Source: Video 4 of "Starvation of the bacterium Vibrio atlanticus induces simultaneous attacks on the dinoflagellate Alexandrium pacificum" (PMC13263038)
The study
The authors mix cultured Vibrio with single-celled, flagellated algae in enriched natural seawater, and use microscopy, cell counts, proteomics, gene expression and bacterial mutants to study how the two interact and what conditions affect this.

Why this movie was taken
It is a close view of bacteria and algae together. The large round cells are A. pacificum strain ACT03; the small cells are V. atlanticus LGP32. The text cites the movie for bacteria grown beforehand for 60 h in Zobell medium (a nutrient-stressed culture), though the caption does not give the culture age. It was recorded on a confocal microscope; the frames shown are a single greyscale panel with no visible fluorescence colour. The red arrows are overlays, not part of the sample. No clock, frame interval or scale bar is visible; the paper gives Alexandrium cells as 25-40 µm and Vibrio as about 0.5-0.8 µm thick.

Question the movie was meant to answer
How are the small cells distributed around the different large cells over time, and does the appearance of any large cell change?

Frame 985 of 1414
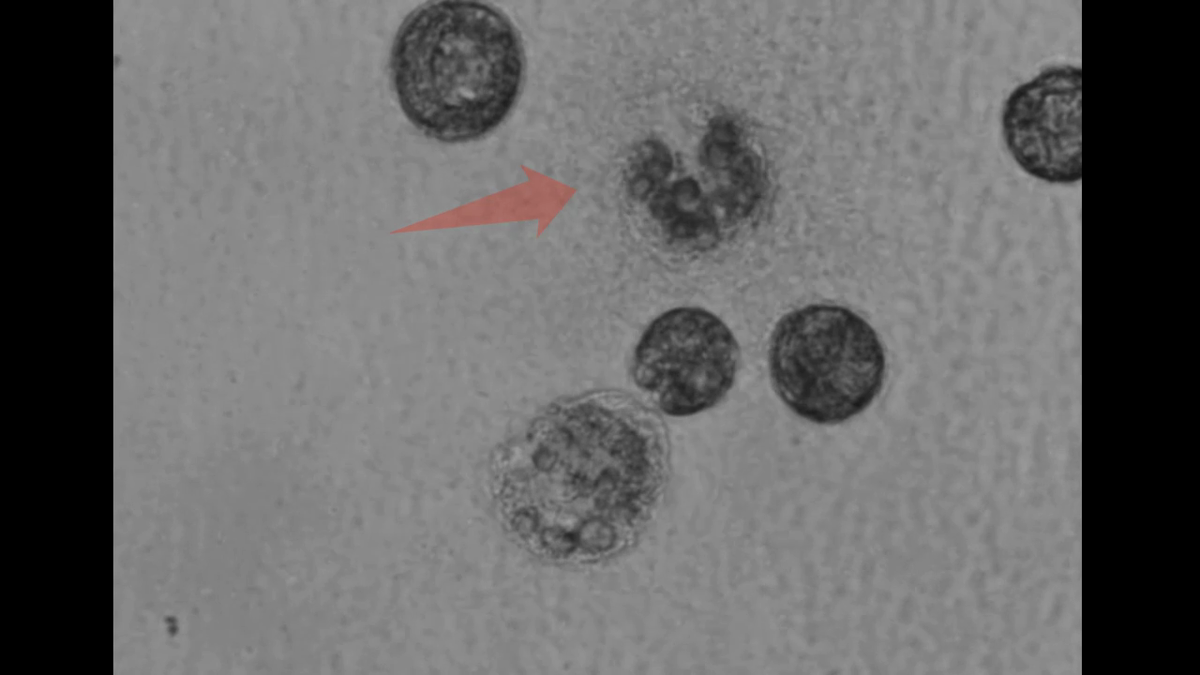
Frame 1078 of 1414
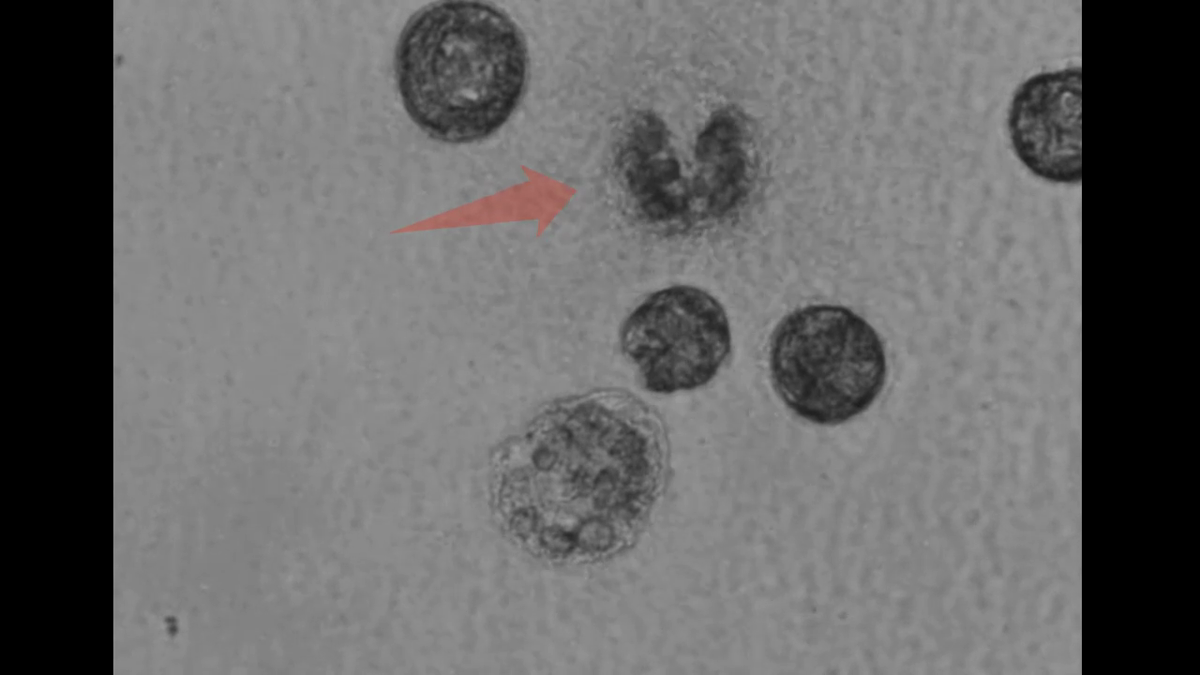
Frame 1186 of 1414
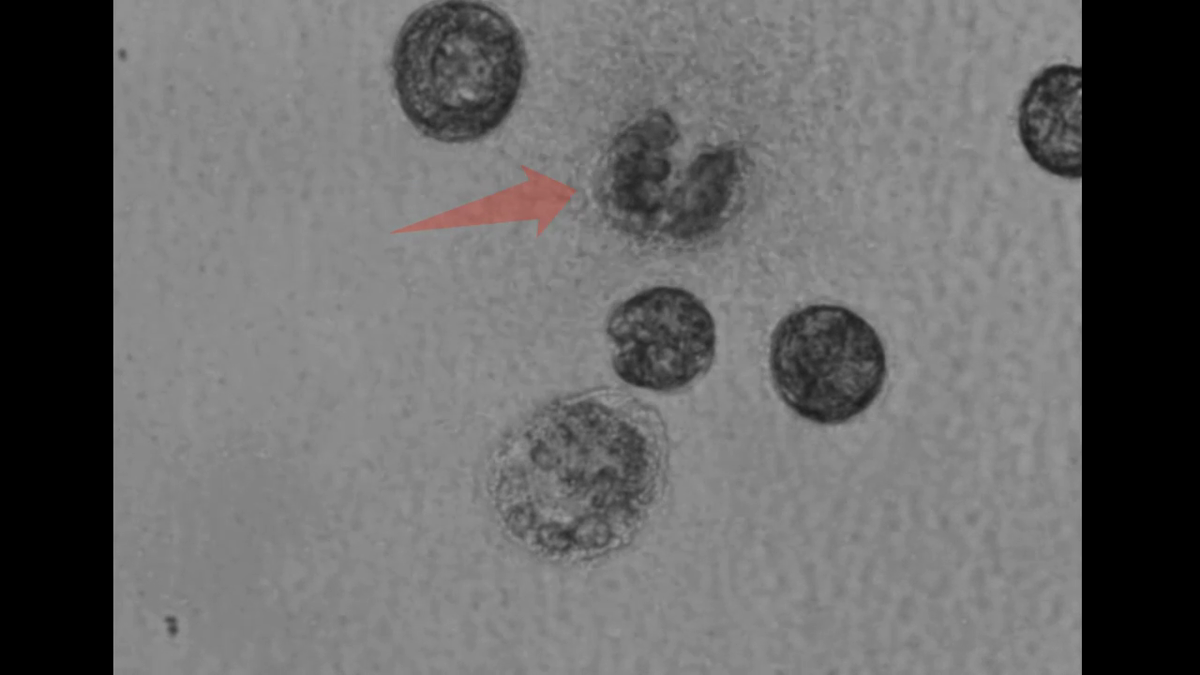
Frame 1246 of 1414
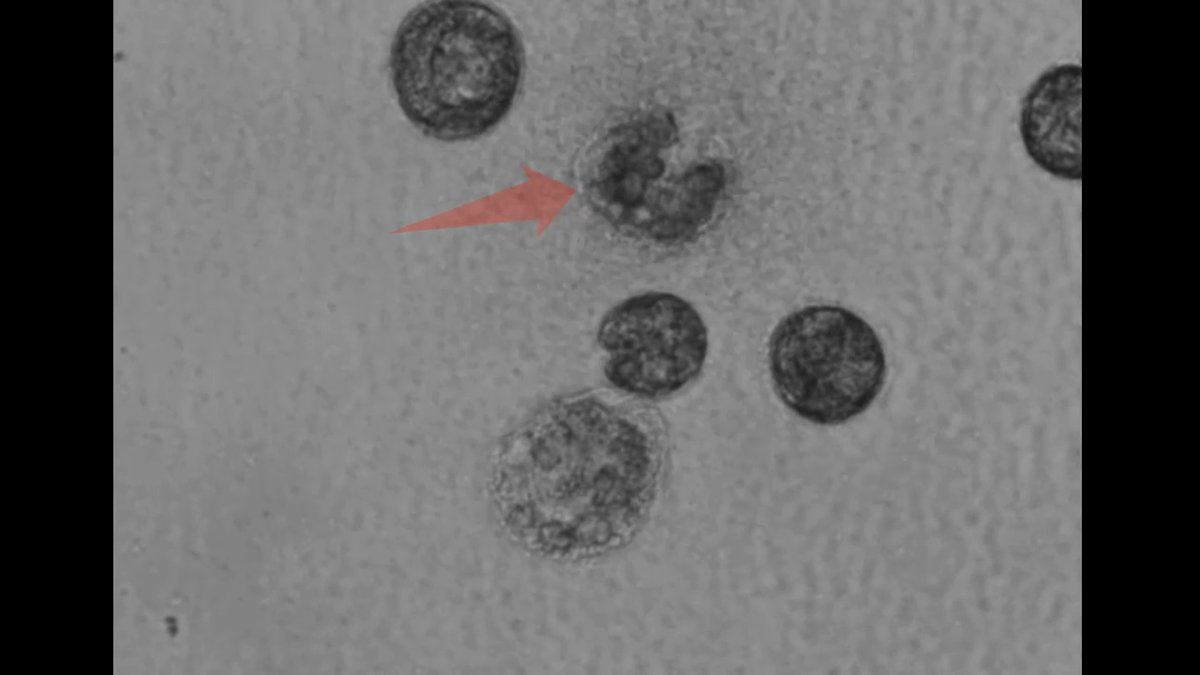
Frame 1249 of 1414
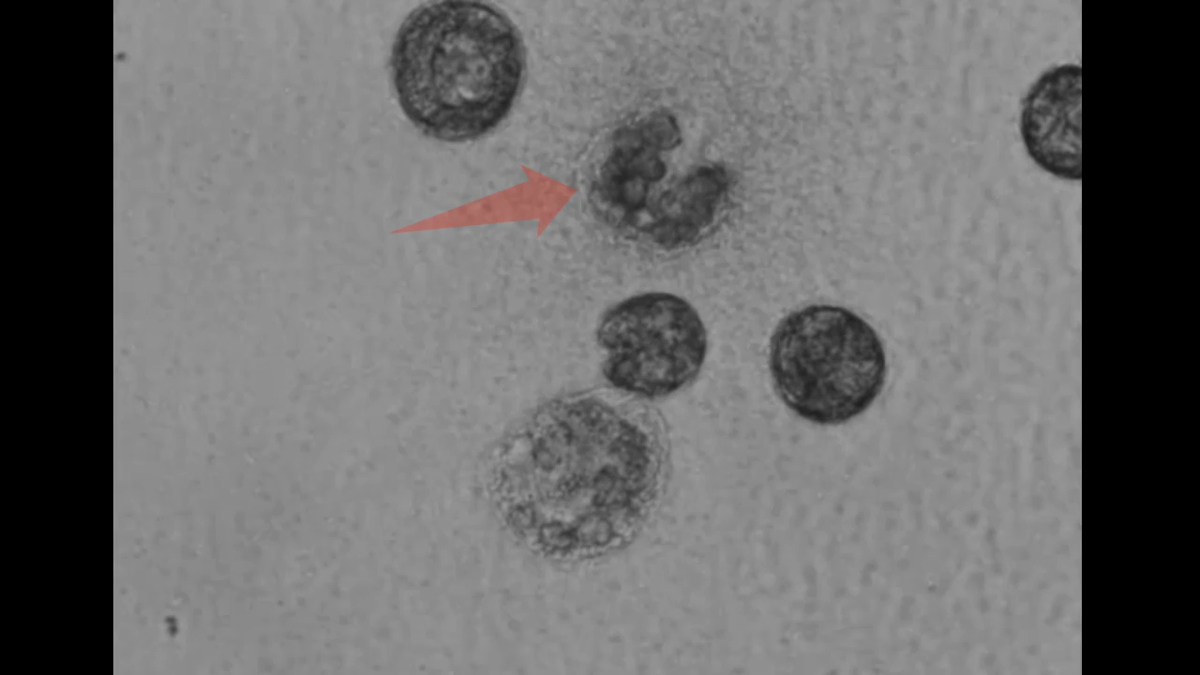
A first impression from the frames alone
One-sense rotation and drift of bodies in and near the crowd, while neighbours stay put. Seen: after barely moving, the C-shaped clump turns in one sense by roughly 105 degrees after frame 886 and shifts sideways. The smaller dense cell drifts and turns in the same sense, and the marginal alga drifts the opposite way. The remnant and the larger cell of the pair stay in place. The motion starts only after the halo is dense. Established: swimming bacteria can push and rotate passive bodies. Inference: the crowd may stir local water and enhance nutrient release, but convection, evaporation flow or surface adhesion of the still cells could give the same pattern.

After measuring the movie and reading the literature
Loose algae turn clockwise near swarming bacteria
In one movie four of six algae turned clockwise while two stayed fixed, and one of two swarmed algae did so in a second movie, but being swarmed did not predict which algae turned, so whether the bacteria turn them remains untested.

A Vibrio crowd gathers round a rupturing Alexandrium. Does it also move its prey? The cause cannot be tested here: no paralysed bacteria, beads, bacterial tracks or visible flagella are available. What can be counted is motion. In Video 4, four of six algae turn clockwise, by 163, 82, 52 and 34 degrees; two algae and a stuck speck stay within 4 degrees. Stage and tracker drift are therefore excluded. The first reader saw the pattern but missed the top-left alga.

The timing needs correcting. The clump had turned about 59 degrees by frame 883, partly as shape change. A second phase starts near frames 900-1000 in three of the four. Halo texture had already levelled off, although moving texture rises a little at several algae. No wider swirl of water was detected, though the method is blind to weak flow where bacteria scramble quickly.

Two counts speak against a simple bacterial cause. Attacked algae turn in only two of four cases across Videos 2 and 4, while algae not marked as targets turn in three of four in Video 4. Moving texture also fails to predict turning: the marginal alga turns where texture is near background, while the larger cell, in more texture, stays still. Sticking to the glass could explain still algae, but was not tested.

Video 2 gives the best support. One attacked alga turns clockwise as green cover around it rises from 6 to over 50 percent, then slows as the crowd leaves. Its bleb confirms about 100 degrees independently. The other attacked alga does not turn. In supernatant movies no sustained turning is seen, but one alga in Video 5 jumps about 43 degrees when a swimmer passes.

The nearest paper opened is PMC13086583: discs of similar size among swimming E. coli turn clockwise on glass. Both microscopes here were upright, so the sense agrees if cameras do not mirror; the rate in Video 2 is much higher. Residual flagella and slow chamber flow remain serious rivals.

The source text and Figures 2-5 do not report turning in the parts I read. Judgement: one-sense turning is real in these few algae; bacterial driving is the leading account at about 0.35, inferred only. If proved, it would be a natural case of a known kind. Nutrient release was not measured.

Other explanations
1. Residual algal motility (stub or transverse flagellum): about 0.25. For: one-sense spin is expected of a dinoflagellate flagellum (established knowledge); it explains halo-poor turning algae. Against: the ruptured clump keeps turning after opening. Flagella unresolved, so untested.
2. Slow chamber flow or evaporation acting on unstuck algae: about 0.20. For: 3 of 4 second-phase onsets cluster; 120-frame increments correlate (clump-margin 0.69, small-margin 0.54, about 11 windows). Against: clump and margin drift in opposite directions; neighbour drift differences look far too small for 34-163 deg of turn (inference). No beads, so untested.
3. Contact, passing swimmers or mechanical recoil of lysis: about 0.15. For: Video 5 kick. Against: Video 4 turning is gradual and no swimmer is seen in the frames viewed.
4. Clump shape change: about 0.05 as the whole cause; contributes in 360-540, cannot turn the intact small cell.
5. Stage, tracker or editing artefact: excluded as the main cause by the still bodies and speck.

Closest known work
PMC13086583 (opened; Grober et al., Nat Phys 2026): symmetric discs of 5-20 um radius on glass in swimming E. coli all turn slowly clockwise through collisions with bacteria on curved paths. Its ref. 20 (Grober 2023, known here only through this citation): colloidal aggregates, clockwise on glass, anticlockwise at air-water. Same: passive bodies of similar size turning one way among motile bacteria. Different: engineered objects, E. coli, uniform bath, slower. Left as new, if the cause were shown: a living or lysing prey cell and a transient natural crowd. As measured, only the turning itself is new.
PMC6422982 (not opened): hydrodynamic trapping of microbes round sinking nutrient sources.
PMC10653928 (not opened): chemotactic Alteromonas attach to and break down a diatom.
PMC13263038 (source, opened): reports attack, not turning. Eight searches were run, so absence from print is weakly tested.

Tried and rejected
- Being attacked predicts turning: came out against (attacked 2 of 4, not marked as targets 3 of 4 in Video 4).
- Local moving texture predicts turning: came out against across bodies (margin turns at 1.4, larger cell still at 2.9). Partly consistent within the clump and small cell over time.
- Motion starts when the halo becomes dense: static texture and decorrelation level off well before 900.
- Swirl of water round the clump: texture at 66-95 px co-rotates, but at 97-120 px longer-lag correlation is 0.02-0.09 and no reliable peak is found. Inner rings show the method detects rotation; it is blind where texture decorrelates within 6 frames, so weak flow is not excluded.
- Playback speed jump at 886: not supported.
- Frame-by-frame shared rotation: 6-frame correlations within about 0.12 of zero.
- Video 5 top-cell track failed first (NCC 0.33); repeat has a step at 0.41 and jumps at 707-719, so +43 deg is approximate.
- Video 2 lower-right track drifts to about +23 deg after frame 84 and fails after 228 as other algae cross; only frames 12-84 serve as control.

